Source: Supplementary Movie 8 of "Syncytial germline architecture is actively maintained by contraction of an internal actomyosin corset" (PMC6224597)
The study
In the C. elegans hermaphrodite gonad, germ cells sit around a shared central cytoplasm, the rachis, and open into it. The authors alter actin and myosin regulators by mutation, RNAi, drugs and laser cuts, and examine gonad structure and the movement of cytoplasm.

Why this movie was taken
It is part of the cytoplasmic streaming experiments. Three panels show the distal gonad in intact, immobilised worms. Left: cyk-1(RNAi) on the temperature-sensitive cyk-1(or596) mutant (strong depletion of a formin, an actin assembly factor). Middle: nmy-2(RNAi) started at the L3 larval stage (strong depletion of non-muscle myosin II). Right: mel-11(RNAi) (depletion of a myosin phosphatase subunit, a negative regulator of myosin). There is no control panel; the control is in Movie 7. Imaging is label-free DIC, focused on a mid-plane with several cytoplasmic particles. Distal is left, proximal right. One frame every 2 s, printed clock 0 to 198 s. Scale bar 5 µm.

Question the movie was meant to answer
How do cytoplasmic particles move in the distal gonad under each perturbation, in what direction and how fast?

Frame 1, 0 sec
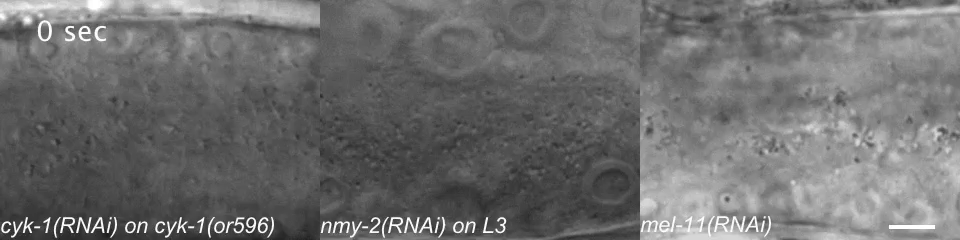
The distal gonad is a syncytial tube: germ cells line its wall and each opens through an actomyosin-rimmed ring into the rachis, a shared core of cytoplasm. In wild type, cytoplasm streams through the rachis from distal to proximal, carrying material from the germ cells to the growing oocytes. The rachis also has a contractile lining, in which formin CYK-1 assembles actin filaments, NMY-2 pulls on them, and MEL-11, as part of myosin phosphatase, restrains that pulling. These worms test whether the corset drives the flow or mainly keeps its channel in shape. Granules, which DIC shows by their refractive index, serve as natural tracers.

At the start, the three gonads already differ. With CYK-1 depleted, sparse granules are scattered through a broad core, with small germ nuclei along the wall. With NMY-2 depleted, a wide band crowded with fine granules runs between a few large nuclei with prominent nucleoli, so the core is probably enlarged and the germ cell layer depleted. With MEL-11 depleted, coarse, clumped granules line up in a narrow central strip beside germ nuclei, as expected if overactive myosin constricts the rachis, though focal plane could contribute. One frame cannot show flow; whether it persists is still open.

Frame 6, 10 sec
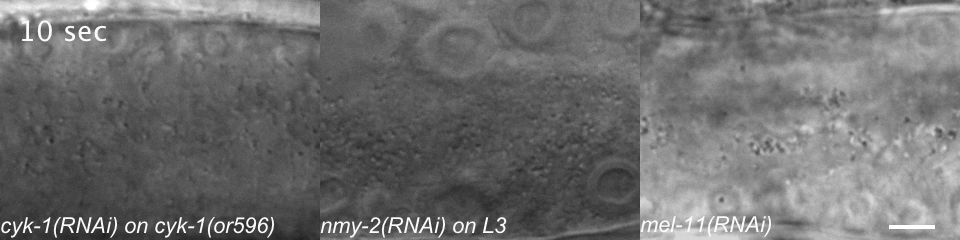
Over these 10 seconds whole-gonad movement is larger than any streaming, so flow has to be judged against the germ nuclei. With CYK-1 depleted, wall nuclei and core granules slide distally together by 0.5 to 0.6 µm. With NMY-2 depleted, the large nuclei and the granule band both slip proximally by 0.3 to 0.4 µm. With MEL-11 depleted, nuclei and granules lurch distally together by about half a micron in the first few seconds. Such shared shifts are probably the immobilised worm or its gonad settling.

The control gonad of Movie 7 streams at about 2.4 µm per minute relative to its germ nuclei, which is only 0.4 µm in this time. Here the granules gain at most 0.1 to 0.2 µm proximally on their nuclei in each gonad. That is too little to establish flow and too little time to exclude it. Within the MEL-11-depleted clumps granules keep nearly the same neighbours, whereas the finer NMY-2-depleted granules reshuffle more.

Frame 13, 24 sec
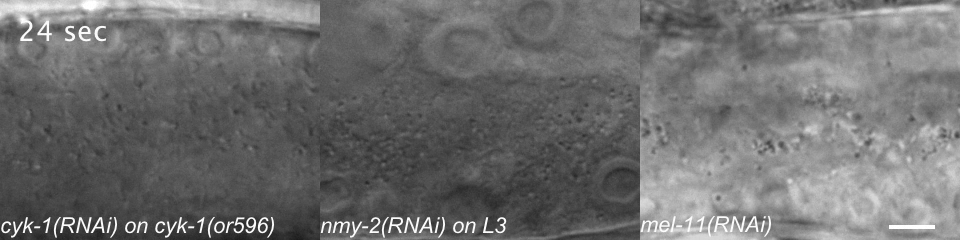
A slow proximal flow begins to separate from gonad movement in the cores lacking CYK-1 or NMY-2. With CYK-1 depleted, the wall nuclei slip another 0.6 µm or so distally, but mid-core granules shift only 0.1 to 0.2 µm the same way. The core therefore lags its wall, which amounts to a relative proximal movement of roughly 0.4 to 0.5 µm, not far below the 0.55 µm expected of control streaming. With NMY-2 depleted, the nuclei move proximally by 0.6 to 0.7 µm and the granules by nearly 0.9 µm, so the granules gain about 0.2 µm on them. Neighbouring granules also change places, but this stirring is laid over a common drift.

With MEL-11 depleted, nuclei and clumps recover proximally by about 0.3 to 0.4 µm together, so most of this is the gonad returning from its earlier lurch. The uppermost clump loosens, its granules spreading and changing places, perhaps partly by moving through the focal plane. The cytoplasm is therefore not a rigid gel.

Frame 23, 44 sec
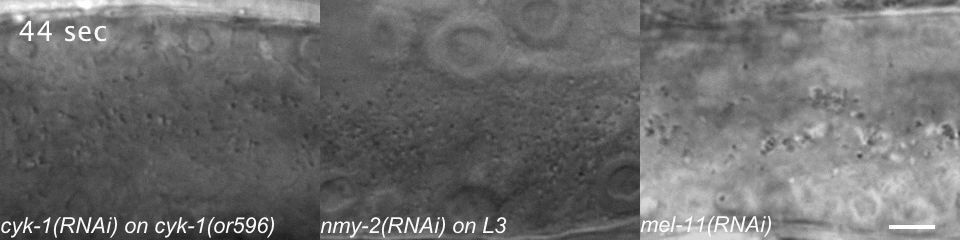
The rachis of the MEL-11-depleted gonad shows a slight proximal gain: its clumps shift 0.25 to 0.5 µm in 20 seconds while the nuclei shift about 0.15 µm. Control streaming would have gained about 0.8 µm. One free granule moves about a micron, obliquely toward the proximal side and the clumps, so the cytoplasm between clumps yields more than the clumps do. The upper clump's granules look distinct again, so its earlier loosening was probably partly a focal change.

With CYK-1 depleted, the whole gonad still slides distally, the wall nuclei by about a micron and mid-core granules by only about half a micron. The core is thus carried backward in the field while moving proximally relative to its wall. With NMY-2 depleted, the large nuclei creep roughly half a micron proximally and the granules about 0.7 µm, so they again gain on their surroundings. In both cores this points to weak flow beneath the local stirring, at somewhat different speeds below control.

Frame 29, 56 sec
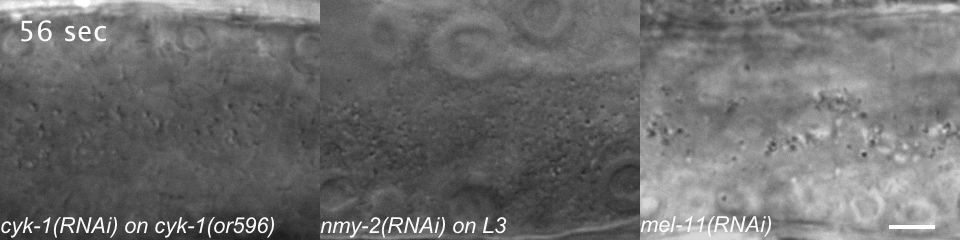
All three cores now gain proximally on their germ nuclei, though each by less than the half micron that control streaming would give in 12 seconds. With MEL-11 depleted, clumps and scattered granules move almost 0.4 µm, about twice as far as the nuclei, so gonad drift explains only half of the shift. The upper clump changes shape as granules exchange places, yet it moves along with its neighbours. Slow flow carrying loosely held granules fits this better than granules locked in place.

With NMY-2 depleted, the granules advance a little over 0.3 µm and the nuclei 0.1 to 0.2 µm. Loss of myosin has therefore neither immobilised the cytoplasm nor abolished its proximal bias, if the depletion is as strong as intended. With CYK-1 depleted, the wall nuclei slip about 0.4 µm distally while mid-core granules move only 0.1 to 0.2 µm, so the core again slides proximally along its own wall.

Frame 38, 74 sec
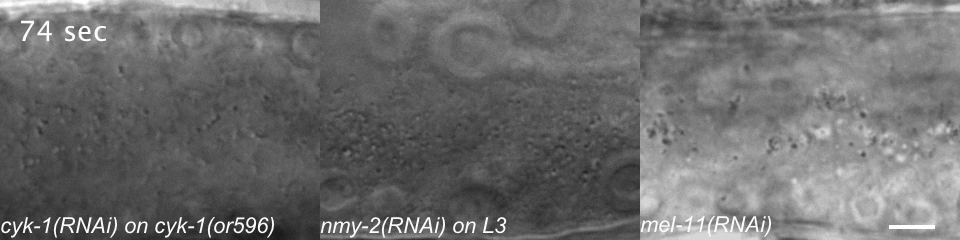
The core of the CYK-1-depleted gonad has turned from distal to proximal movement. Mid-core granules advance 0.1 to 0.25 µm while the wall nuclei still slip about 0.25 µm distally, which adds up to roughly 0.4 µm of flow relative to the wall in 18 seconds. Granules near the wall lag, as expected of fluid flowing through a tube. Control streaming would have gained about 0.7 µm.

With MEL-11 depleted, the nuclei now hold almost still while the band of clumps creeps proximally by about 0.2 µm, so a very slow flow remains after drift has stopped. The distinct granule beside the upper clump moves only about 0.1 µm, and it sways on the way, so the flow is weak and uneven among granules. With NMY-2 depleted, the granules advance 0.4 to 0.5 µm and the nuclei about 0.2 µm. Thermal motion can explain their reshuffling but not this shared proximal gain.

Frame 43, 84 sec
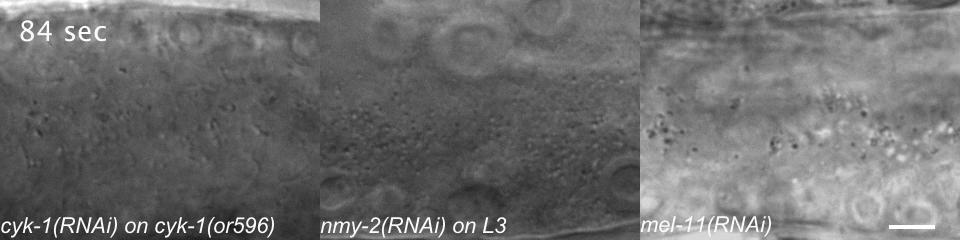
Flow through the MEL-11-depleted rachis is barely detectable over these 10 seconds. Its granules gain 0.1 to 0.2 µm proximally while the germ nuclei stay put, against about 0.4 µm expected in the control. The distinct granule beside the upper clump sways proximally and largely returns, and granules in the ring-like cluster nearby trade places. Individual granules thus wander by as much as the flow carries them, which makes the flow hard to see.

With CYK-1 depleted, the distal slip of the wall nuclei has slowed to a tenth or two of a micron, and mid-core granules drift about 0.1 µm proximally. With NMY-2 depleted, the granules advance about 0.35 µm and the nuclei 0.1 to 0.2 µm. In both cores random stirring rides on a slow proximal stream, so neither formin-made actin nor myosin appears essential for some flow to persist, unless enough of either protein remains after depletion.

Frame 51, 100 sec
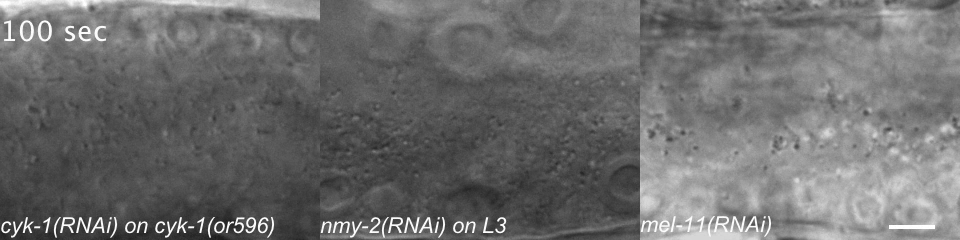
The NMY-2-depleted gonad jerks distally as a whole between 88 and 90 seconds. Granules and large nuclei move together by about 0.85 µm in 2 seconds, then recover most of it over the next several seconds. Because core and wall move alike, this is probably a twitch of the worm or a shift of the field, not reversed streaming. Apart from the jerk, the granules keep gaining slowly on the nuclei in the proximal direction.

With MEL-11 depleted, the granule band advances 0.2 to 0.3 µm in 16 seconds, including the distinct granule, while the nuclei move less than 0.1 µm. This is weak flow, about a third of what the control would show. The upper clump looks sparser, perhaps because some of its granules left the focal plane. With CYK-1 depleted, mid-core granules advance 0.2 to 0.35 µm while the wall nuclei slip 0.1 to 0.2 µm distally, so flow relative to the wall is clearer here than in the MEL-11-depleted rachis.

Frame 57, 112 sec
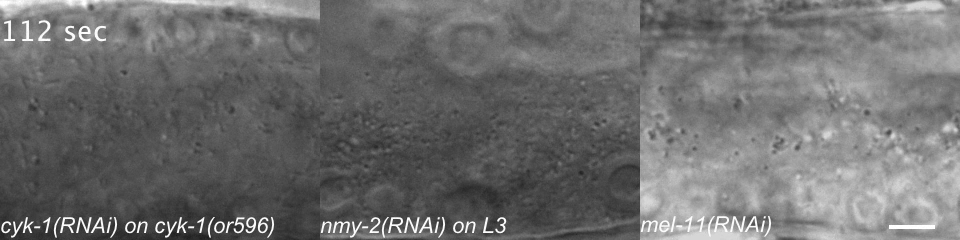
With MEL-11 depleted, flow in the rachis has nearly paused. The distinct granule beside the upper clump and the granule band around it gain only about 0.1 µm in 12 seconds while the nuclei hold still; control streaming would give half a micron. The darkest granule of the ring-like cluster shifts about 0.3 µm, mostly across the rachis axis, so local slack remains. Late in the interval a rounded outline appears beside the granules, probably a germ nucleus coming into focus. It places the cell layer right against the narrow granule strip, consistent with a constricted rachis.

With CYK-1 depleted, core granules advance by only about 0.1 µm, but the wall nuclei slip slightly distally, so a gain of about 0.2 µm on the wall remains. With NMY-2 depleted, the crowded granules keep changing neighbours and together advance about 0.3 µm, roughly 0.15 µm more than the large nuclei.

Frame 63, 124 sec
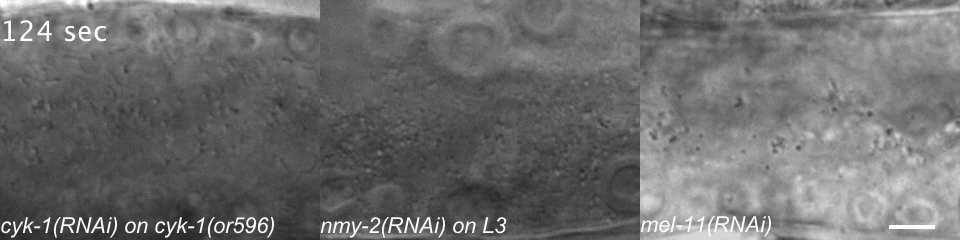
The core of the CYK-1-depleted gonad surges proximally at nearly control speed. Its granules advance about 0.55 µm in 12 seconds, roughly 2.8 µm per minute, while the wall nuclei move only about 0.1 µm. The movement is fastest in mid-core and much slower toward the wall, as expected of a stream through a tube and hard to explain by local wandering. A formin-depleted gonad can thus still stream, at least briefly, although residual CYK-1 or other actin assembly factors may contribute.

With MEL-11 depleted, the distinct granule creeps proximally by about 0.3 µm while the nuclei hold nearly still. The darkest granule of the ring-like cluster ends almost where it began, and two faint granules between them shift by about 0.15 and 0.4 µm, so the weak flow is uneven. The germ nucleus beside the strip becomes clearer. With NMY-2 depleted, the granules gain 0.1 to 0.25 µm on the nuclei, again proximally.

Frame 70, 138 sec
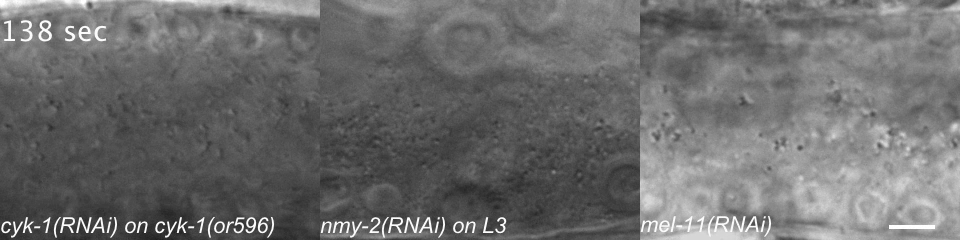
The core of the CYK-1-depleted gonad keeps streaming proximally, though less fast. Granules advance 0.3 to 0.65 µm in 14 seconds while the wall nuclei follow by only 0.1 to 0.2 µm. The earlier surge was therefore not a single jostle.

The MEL-11-depleted gonad drifts proximally by nearly 0.2 µm, judged from its nuclei, and its granules move 0.25 to 0.4 µm. The distinct granule contributes about 0.3 µm and then stops. Its small steps since 84 seconds add up to about a micron, several times the few tenths moved by the nuclei. That rules out simple back-and-forth confinement and shows slow flow, well below the control rate.

With NMY-2 depleted, the whole gonad jerks distally again, by about 0.6 to 0.8 µm between 126 and 128 seconds, nuclei and granules together, so this is bodily movement rather than flow. On either side of the jerk the granules continue to gain slightly on the nuclei.

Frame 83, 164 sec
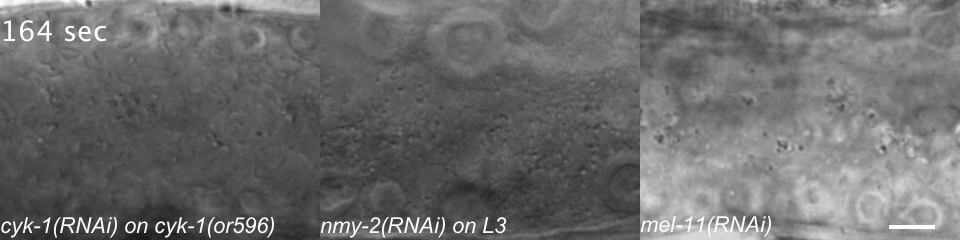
The core of the CYK-1-depleted gonad streams steadily in the proximal direction. Mid-core granules advance 0.6 to 0.85 µm in 26 seconds, about 1.4 to 2 µm per minute, and one small group moves about a micron. A fainter pair nearer the wall gains only about 0.3 µm, and the wall nuclei barely move. The speed falls smoothly from core to wall, so this difference is the profile of fluid flowing in a tube rather than local wandering. Control streaming would have gained about a micron.

With MEL-11 depleted, granules and clumps advance 0.2 to 0.6 µm while the nuclei move about 0.1 µm or less. Most of this is slow flow, not gonad drift, but it is only a quarter to a third of control.

With NMY-2 depleted, the granules move proximally by 0.4 to 0.5 µm and the neighbouring nuclei by about 0.1 µm. The crowded core flows slowly even while its granules change neighbours.

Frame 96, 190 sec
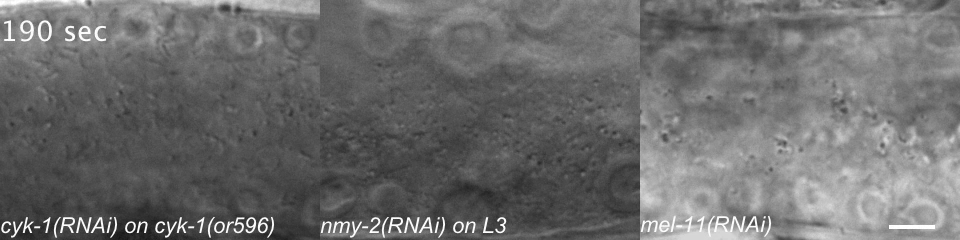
The proximal stream in the CYK-1-depleted gonad has stopped. Over 26 seconds its core granules drift distally by only a few tenths of a micron, as do the wall nuclei, so almost no flow relative to the wall remains; control streaming would have gained about a micron. The nuclei sharpen, so the focal plane has shifted slightly, but the visible granules across the core all lack the earlier proximal motion. Streaming without CYK-1 is thus intermittent, perhaps because the weakened lining cannot hold a steady channel or pressure difference.

With MEL-11 depleted, granules creep proximally by 0.1 to 0.3 µm while the nuclei hold still or slip slightly back. Speckles beside or over the neighbouring germ nucleus change position by about a micron, possibly different particles passing through focus. With NMY-2 depleted, the granules advance about 0.4 µm and the nuclei 0.1 to 0.2 µm, so its slow proximal flow continues.

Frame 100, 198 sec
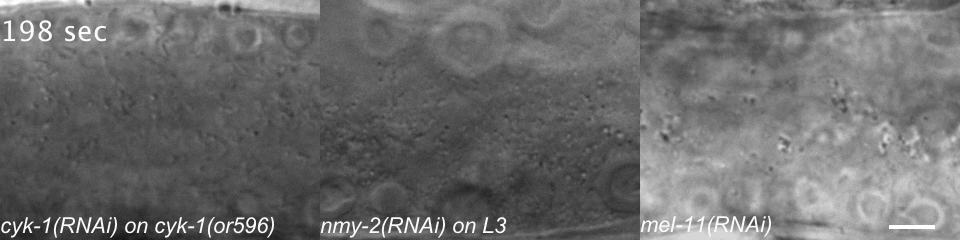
Little moves in these last 8 seconds, in which even the control would gain only 0.3 µm. With MEL-11 depleted, the granule band gains about 0.1 µm on still nuclei and the distinct granule stays within 0.1 µm. Since 84 seconds that granule has gone about 1.2 µm, less than a micron of it relative to the nuclei, against some 4.5 µm in the control. Its rachis is therefore slow rather than blocked. With CYK-1 depleted, core and wall hold nearly still, so the stream has not resumed. With NMY-2 depleted, the granules reshuffle with no clear gain.

Contractility is thus not simply the motor of the flow. Germ cells of the distal gonad are known to donate material to the rachis [PMC8548275], and a channel of any width would carry it. MEL-11 loss constricts the rachis [PMC10112912], where a given flux should speed up, so slowing probably means lost transport. Where the core is widened, the same flux would move more slowly, so some of the slowing there may cost little.

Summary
In wild type, germ cells open into a shared rachis, through which cytoplasm streams proximally to feed oocytes. CYK-1 builds actin filaments in its contractile lining, NMY-2 pulls on them, and MEL-11 restrains the pulling. All three perturbed gonads keep a proximal flow, but slower than the control of Movie 7, and partly hidden by movement of the gonad itself.

With CYK-1 depleted, wall nuclei slid distally by about 3.5 µm until about 110 s, carrying the core partly with them. Relative to the wall the core flowed proximally, surged to near-control speed at 112 to 124 s, then stopped after about 164 s.

With NMY-2 depleted, crowded granules changed neighbours while moving proximally faster than the large nuclei. The whole gonad slid proximally for the first 45 s or so and jerked distally at 88 to 90 s and 126 to 128 s.

With MEL-11 depleted, coarse clumps crept proximally in a narrow strip, 1.3 to 2.8 µm in all for the well-tracked ones, while nuclei moved about half a micron. Granules stirred within clumps, so the cytoplasm was slow, not gelled or fully blocked.

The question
The particles move proximally, relative to germ nuclei, in all three gonads. The control of Movie 7 runs at about 2.4 µm per minute (about 2.9 without subtracting nuclear drift). With CYK-1 depleted the core moves at about 1.0 to 1.5 µm per minute up to 164 s, briefly 2.5 or more (112 to 124 s), then near zero (164 to 198 s). With NMY-2 depleted it moves at about 1 µm per minute. With MEL-11 depleted it moves at about 0.5 to 0.7 µm per minute, roughly a quarter of control. Speed is highest in mid-core and falls toward the wall, as in tube flow. Each value comes from one gonad, so it describes these examples, not the spread between worms. Reduced streaming after mel-11 RNAi is also reported by the same laboratory [PMC10112912].

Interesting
First, nuclei beside the NMY-2-depleted core are enlarged: the largest spans about 7 µm and others about 5 µm, against about 3 to 4 µm in the other gonads and the control, if the scale is shared. They might be polyploid after failed divisions, at another stage, or somatic. I am confident of the size, not the cause; DNA, lamin and germline markers would tell.

Second, MEL-11-depleted granules are coarser, clumped and confined: the moving strip is about 7 to 8 µm wide, against about 10 µm in the control, with a germ nucleus directly beside it. Excess contraction may both narrow the channel and crowd its granules, or slow transport may let them aggregate. A membrane marker for rachis width, organelle markers, and lowering NMY-2 in the same worms would test this.

Third, flow survives with little myosin and, for a time, with little formin. Residual protein may suffice, or the flow may be driven elsewhere, for instance by donating germ cells and growing oocytes, while the corset sets channel shape. My confidence is moderate; measuring flow and rachis width together in many gonads, with protein levels, would separate speed from flux. Why the CYK-1-depleted stream stopped is unclear; a longer recording would show whether it restarts.

